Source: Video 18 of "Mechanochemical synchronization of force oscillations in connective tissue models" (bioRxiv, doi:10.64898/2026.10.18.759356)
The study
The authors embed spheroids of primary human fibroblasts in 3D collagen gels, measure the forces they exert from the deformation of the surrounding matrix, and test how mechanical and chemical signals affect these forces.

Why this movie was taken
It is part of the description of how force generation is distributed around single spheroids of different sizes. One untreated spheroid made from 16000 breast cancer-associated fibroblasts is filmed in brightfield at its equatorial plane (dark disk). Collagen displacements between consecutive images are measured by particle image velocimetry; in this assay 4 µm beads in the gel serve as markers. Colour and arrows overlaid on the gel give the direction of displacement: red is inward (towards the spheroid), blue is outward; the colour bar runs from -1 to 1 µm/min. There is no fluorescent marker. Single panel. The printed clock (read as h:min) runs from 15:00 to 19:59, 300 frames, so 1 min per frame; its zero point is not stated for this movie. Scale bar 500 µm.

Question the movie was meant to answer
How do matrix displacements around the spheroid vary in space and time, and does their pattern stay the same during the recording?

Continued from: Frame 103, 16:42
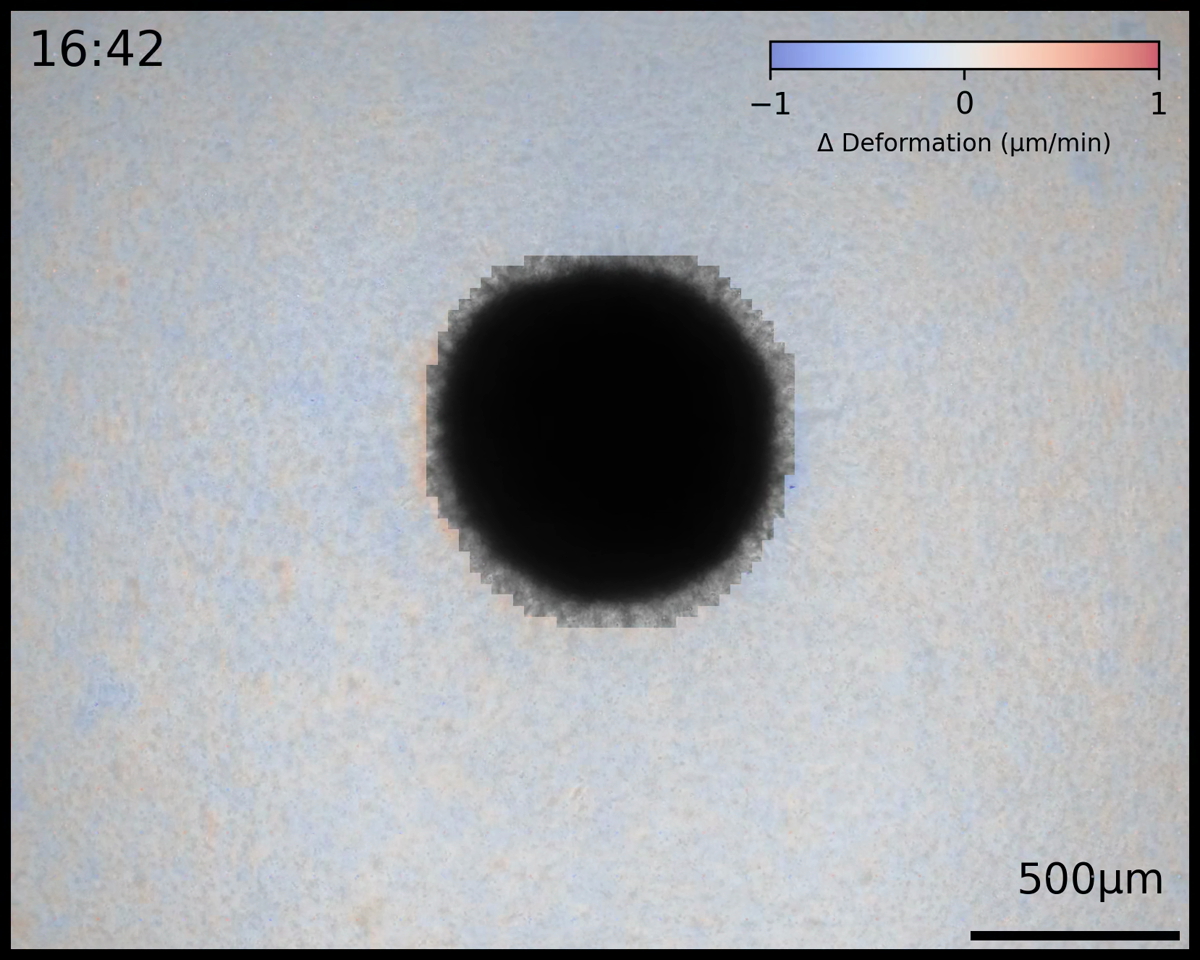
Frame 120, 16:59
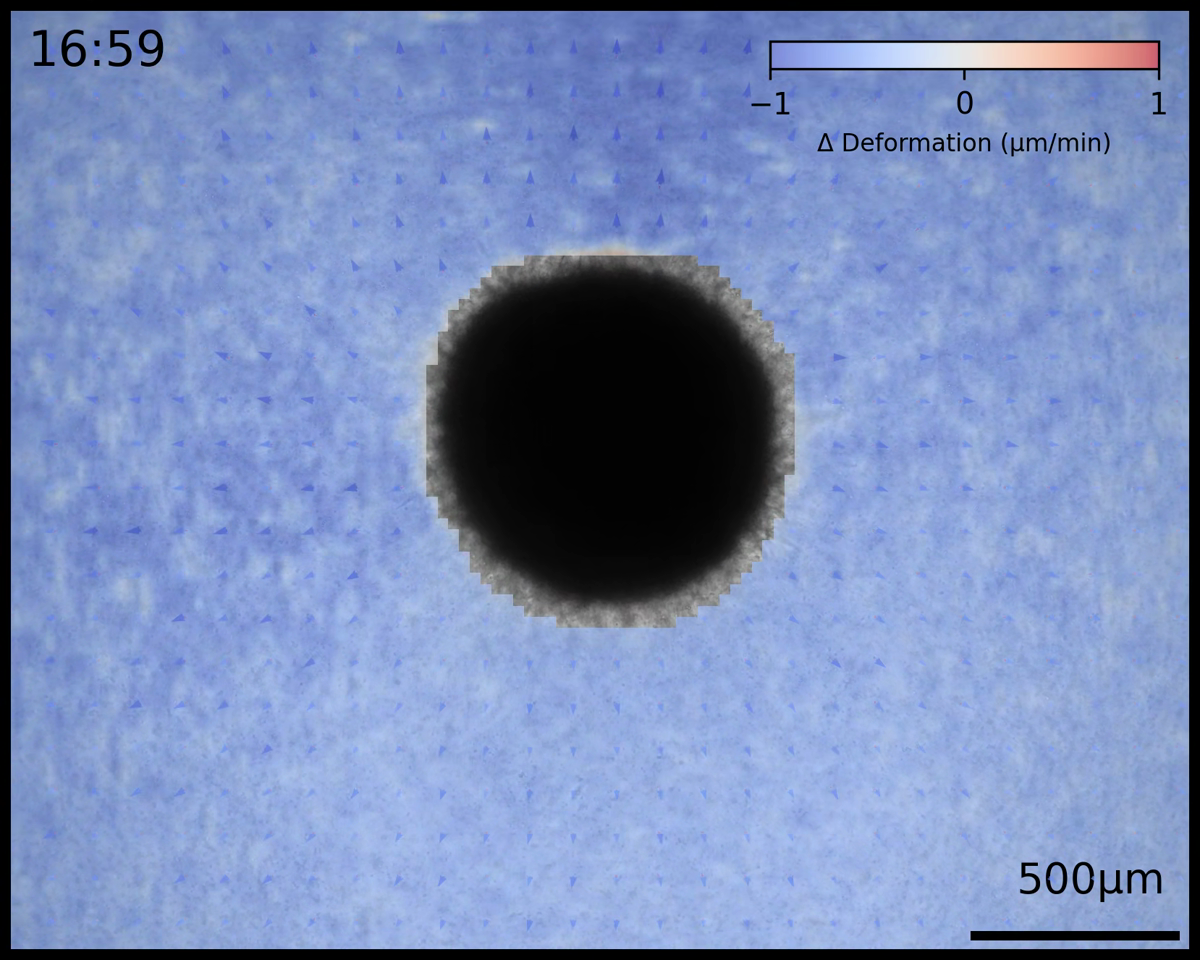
The spheroid goes through another load-and-fire cycle, with a stronger final contraction than before. Gentle inward motion of about 0.2 µm/min on all sides runs from 16:45 to 16:53, mottled along one flank at 16:50 and beyond a pole at 16:53, and wanes almost to nothing at 16:56. At 16:57 the fibroblasts contract abruptly: gel moves inward on every side at about 0.5 µm/min, above 0.7 beyond one flank next to the favoured pole, right up to the rim. By 16:58 the inward motion is confined to the favoured pole and its neighbourhood, while the opposite pole already recoils. By 16:59 the whole field moves outward, at more than half a µm/min and fastest beyond that pole.

The lull, burst and sequential release are hard to obtain from a smooth temperature or focus cycle, and expected if excitable cell groups trigger one another and then relax. Stretch-activated contractility followed by a refractory period can produce such pulses in models of tissues (PMC12395394). Neither myosin nor calcium is imaged here, so the trigger is a guess. Gel near the rim recoils nearly as fast as distant gel apart from a thin edge fringe. The spheroid's outline is unchanged.

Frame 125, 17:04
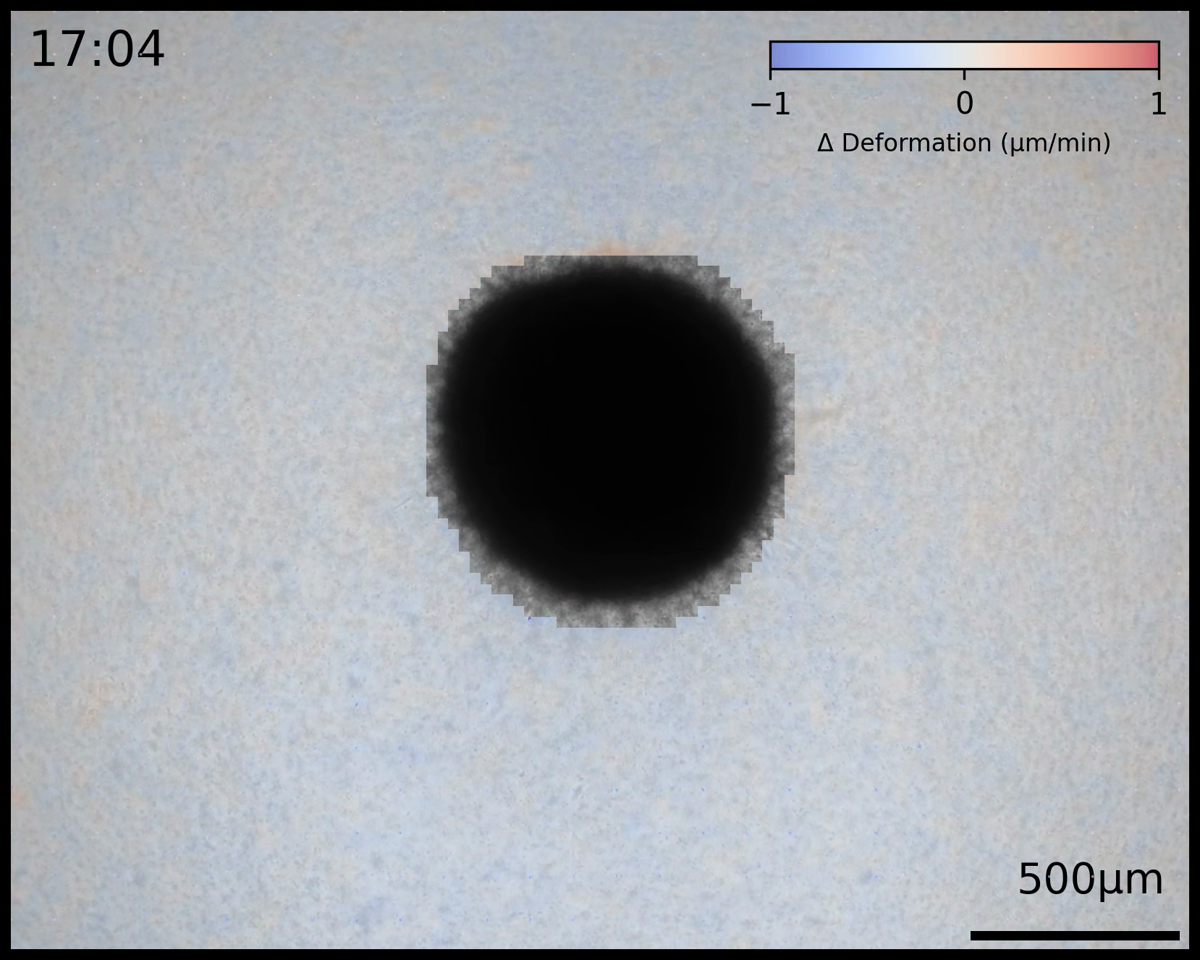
The recoil peaks and dies away, leaving the gel close to rest, as in the earlier cycles. Outward motion is greatest at 17:00, about 0.6 µm/min on average and 0.9 beyond the favoured pole, the sector where contraction lingered longest. It then weakens minute by minute, roughly halving every minute and a half, until by 17:04 most of the gel sits near zero, with faint outward traces and scattered inward specks.

This smooth decay is what viscoelastic collagen should show once the fibroblasts have dropped their tension: fibres that were stretched by the surge shorten back quickly, then more slowly as stored strain runs out. Near and far gel slow together because the stiffened network is mechanically continuous. Cells beginning to pull again would also oppose the recoil and shorten it, and the map cannot separate this from passive slowing.

A small patch against the rim at that pole remains slightly inward while the surrounding gel moves outward, and stands out at 17:04 once the gel is quiet. A fixed tracking error at the spheroid's edge is likelier than local pulling. The spheroid does not visibly compact, and the quiet gel may still be under tension.

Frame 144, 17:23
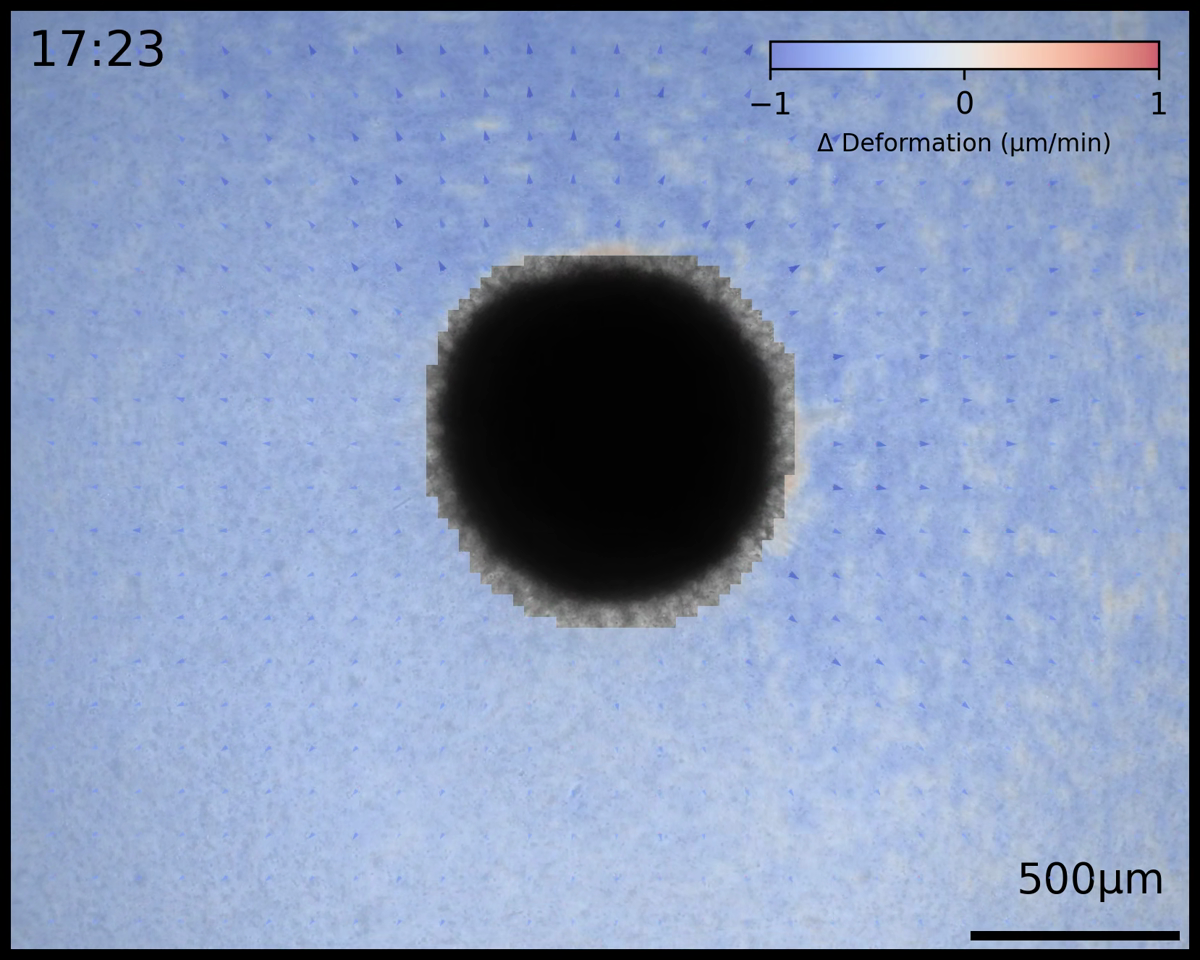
The fibroblasts complete another cycle, ending in the strongest contraction so far. From 17:07 collagen converges on all sides at about 0.2 µm/min, with weak maxima that shift between poles and flank, and this tightening fades to less than 0.1 µm/min by 17:18. At 17:19 the gel surges inward at 0.67 µm/min on average, up to nearly 0.9 beyond the favoured pole and adjoining flanks but only about 0.4 beyond the opposite pole. Most cells around the spheroid must have shortened within the same minute.

Release again has an order. At 17:20 gel beyond one flank still moves inward while most of the rest has turned outward, so the last cells to pull are the last to let go. By 17:21 recoil is everywhere and at its peak, just over 0.6 µm/min, and by 17:23 it has weakened to about 0.4, fastest beyond the favoured pole and the other flank.

The strong surge is followed by a slightly stronger recoil than before, as expected if collagen stores and returns the strain. The fringe at the rim turns outward at 17:10 and inward at 17:23, opposite to the gel, so it is probably an edge-tracking error. The spheroid shows no compaction.

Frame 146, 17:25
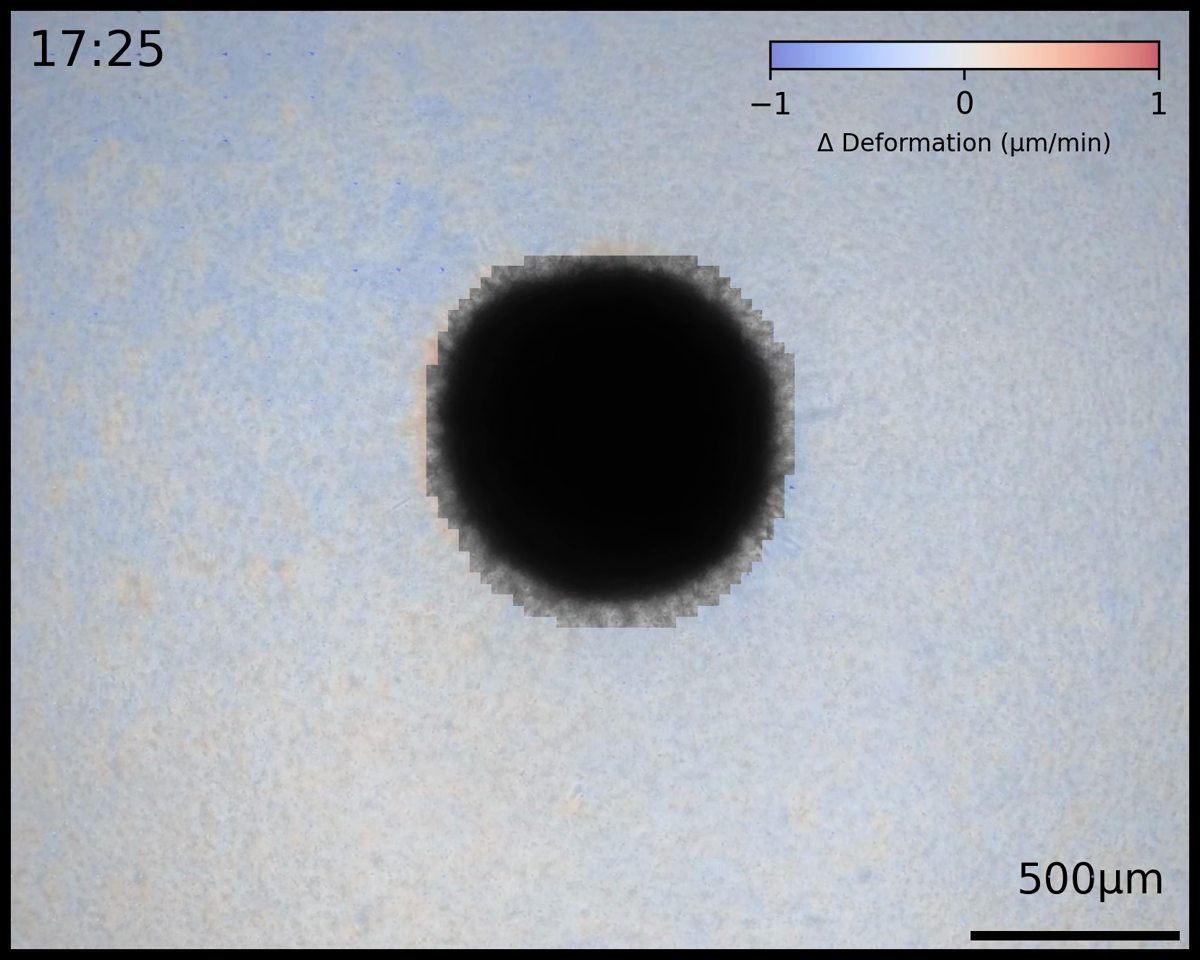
The recoil fades and the gel comes close to rest again, so the spheroid's pull and the network's resistance are nearly balanced. Mean outward speed falls from about 0.4 µm/min at 17:23 to 0.2 at 17:24 and 0.1 at 17:25. As in earlier cycles, collagen near to and far from the cells slows together, as a connected viscoelastic network should when stored strain runs out.

The slowing is not symmetrical. At 17:23 outward motion was fastest beyond the favoured pole and one flank; by 17:24 that flank has quietened more, and the faint remainder at 17:25 lies mainly beyond the favoured pole and the opposite flank, the side that pulled last at 17:20. A later release there would leave it recoiling longest, although uneven fibre stiffness or anchoring could do the same.

The inward fringe at the rim also changes flanks: it disappears from the first and appears along the opposite one by 17:25. Fibroblasts there may have begun pulling, but such a quick switch at the edge favours a tracking error. No compaction is visible.

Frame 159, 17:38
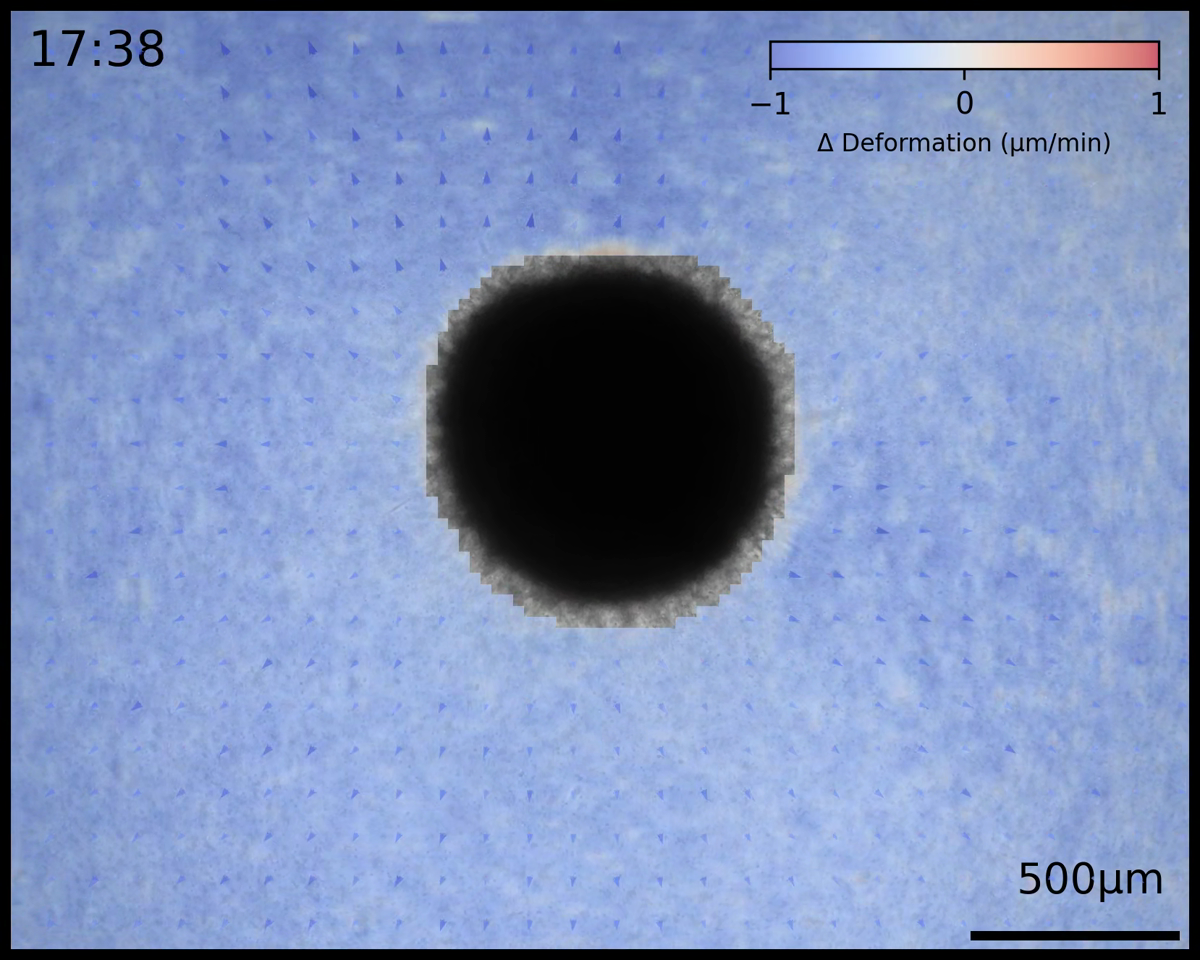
The spheroid's surroundings pass through another slow inward phase, a travelling contraction and an abrupt recoil. Collagen converges faintly from nearly all sides by 17:27, reaches about a quarter of a µm/min at 17:32–17:33, and weakens at 17:34. At 17:35 a surge begins along one flank, with gel moving inward at about half a µm/min close to the rim.

The surge then leaves its starting place in two directions. At 17:36 two opposite sectors move inward at about half a µm/min while gel at the starting side barely moves; at 17:37 inward motion remains only between the opposite pole and the other flank, and the starting side recoils. Sample drift cannot give this sequence. Fibroblasts exciting their neighbours along both sides of the spheroid until the two fronts meet would do so. The half-circuit takes about 2 minutes, or roughly 0.6 mm/min along the surface, fast enough to need coupling through tension, calcium or cell contacts, none of which is imaged.

By 17:38 outward motion covers the field at about half a µm/min. It follows the last recoil peak by 17 minutes, so the beat is not strict. Fringes at the rim again reverse opposite to the gel, probably by edge tracking. No compaction is visible.

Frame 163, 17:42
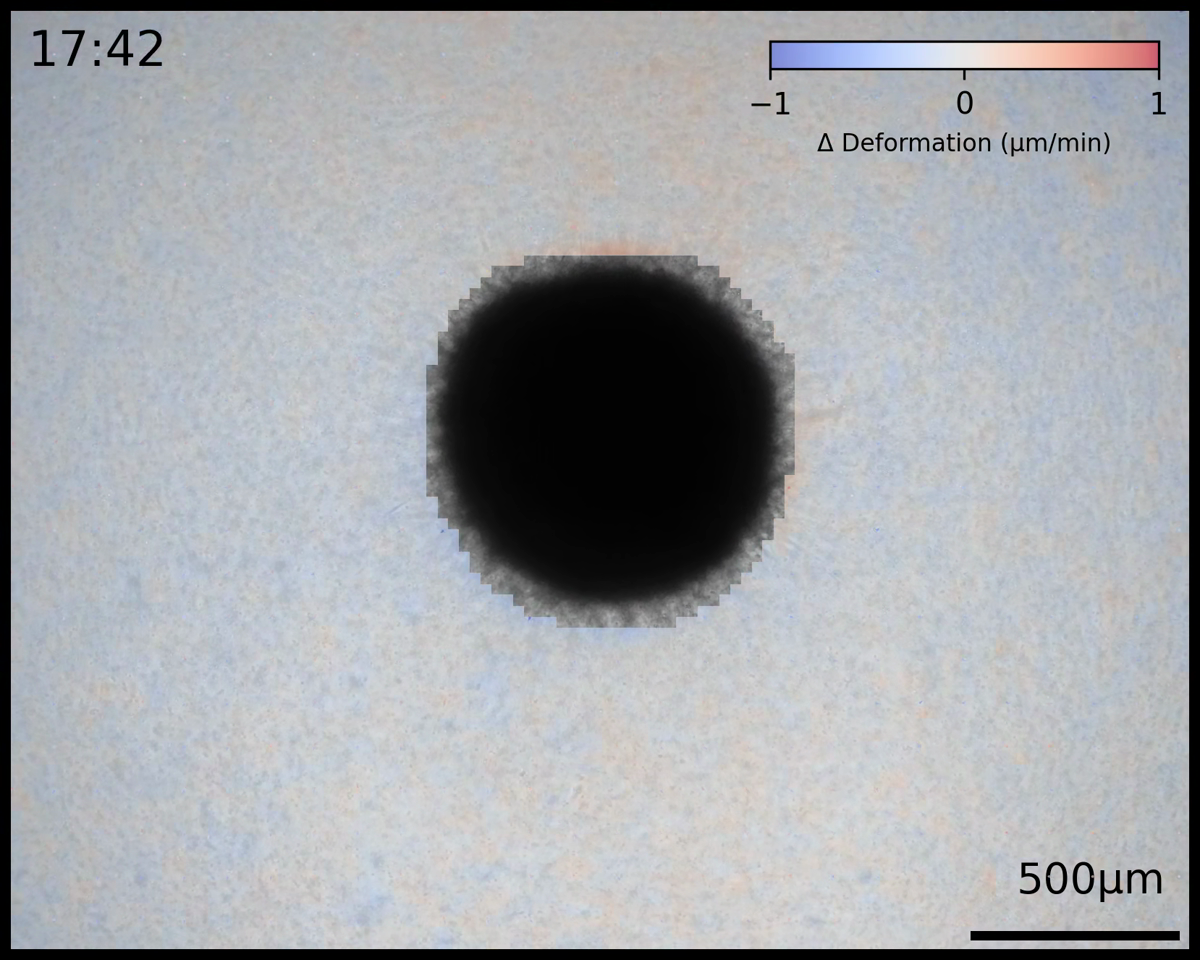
The spheroid's gel completes its recoil and returns to near rest by 17:42, where pull and matrix resistance roughly balance, with only faint inward traces beyond the two poles and faint outward ones along the flanks.

The recoil does not stay centred on one sector. Outward motion is fastest beyond the favoured pole at 17:38, but by 17:39 beyond the opposite pole and adjoining flank, where it lingers, mottled, at 17:40 before fading across the whole field at 17:41. That later sector includes the side where the contraction arrived last, at 17:37, so its cells probably also released last and left their collagen recoiling when the rest had slowed. In earlier pulses the favoured pole was often both last to pull and fastest to recoil. "Favoured pole" is therefore only a tendency that follows where a pulse ends, not a fixed weak or strong side of the spheroid.

The inward fringe at the rim appears beside the new fast sector and vanishes as that gel slows, which points to an edge-tracking effect rather than local pulling. The spheroid shows no compaction, and may still hold the collagen under steady tension.

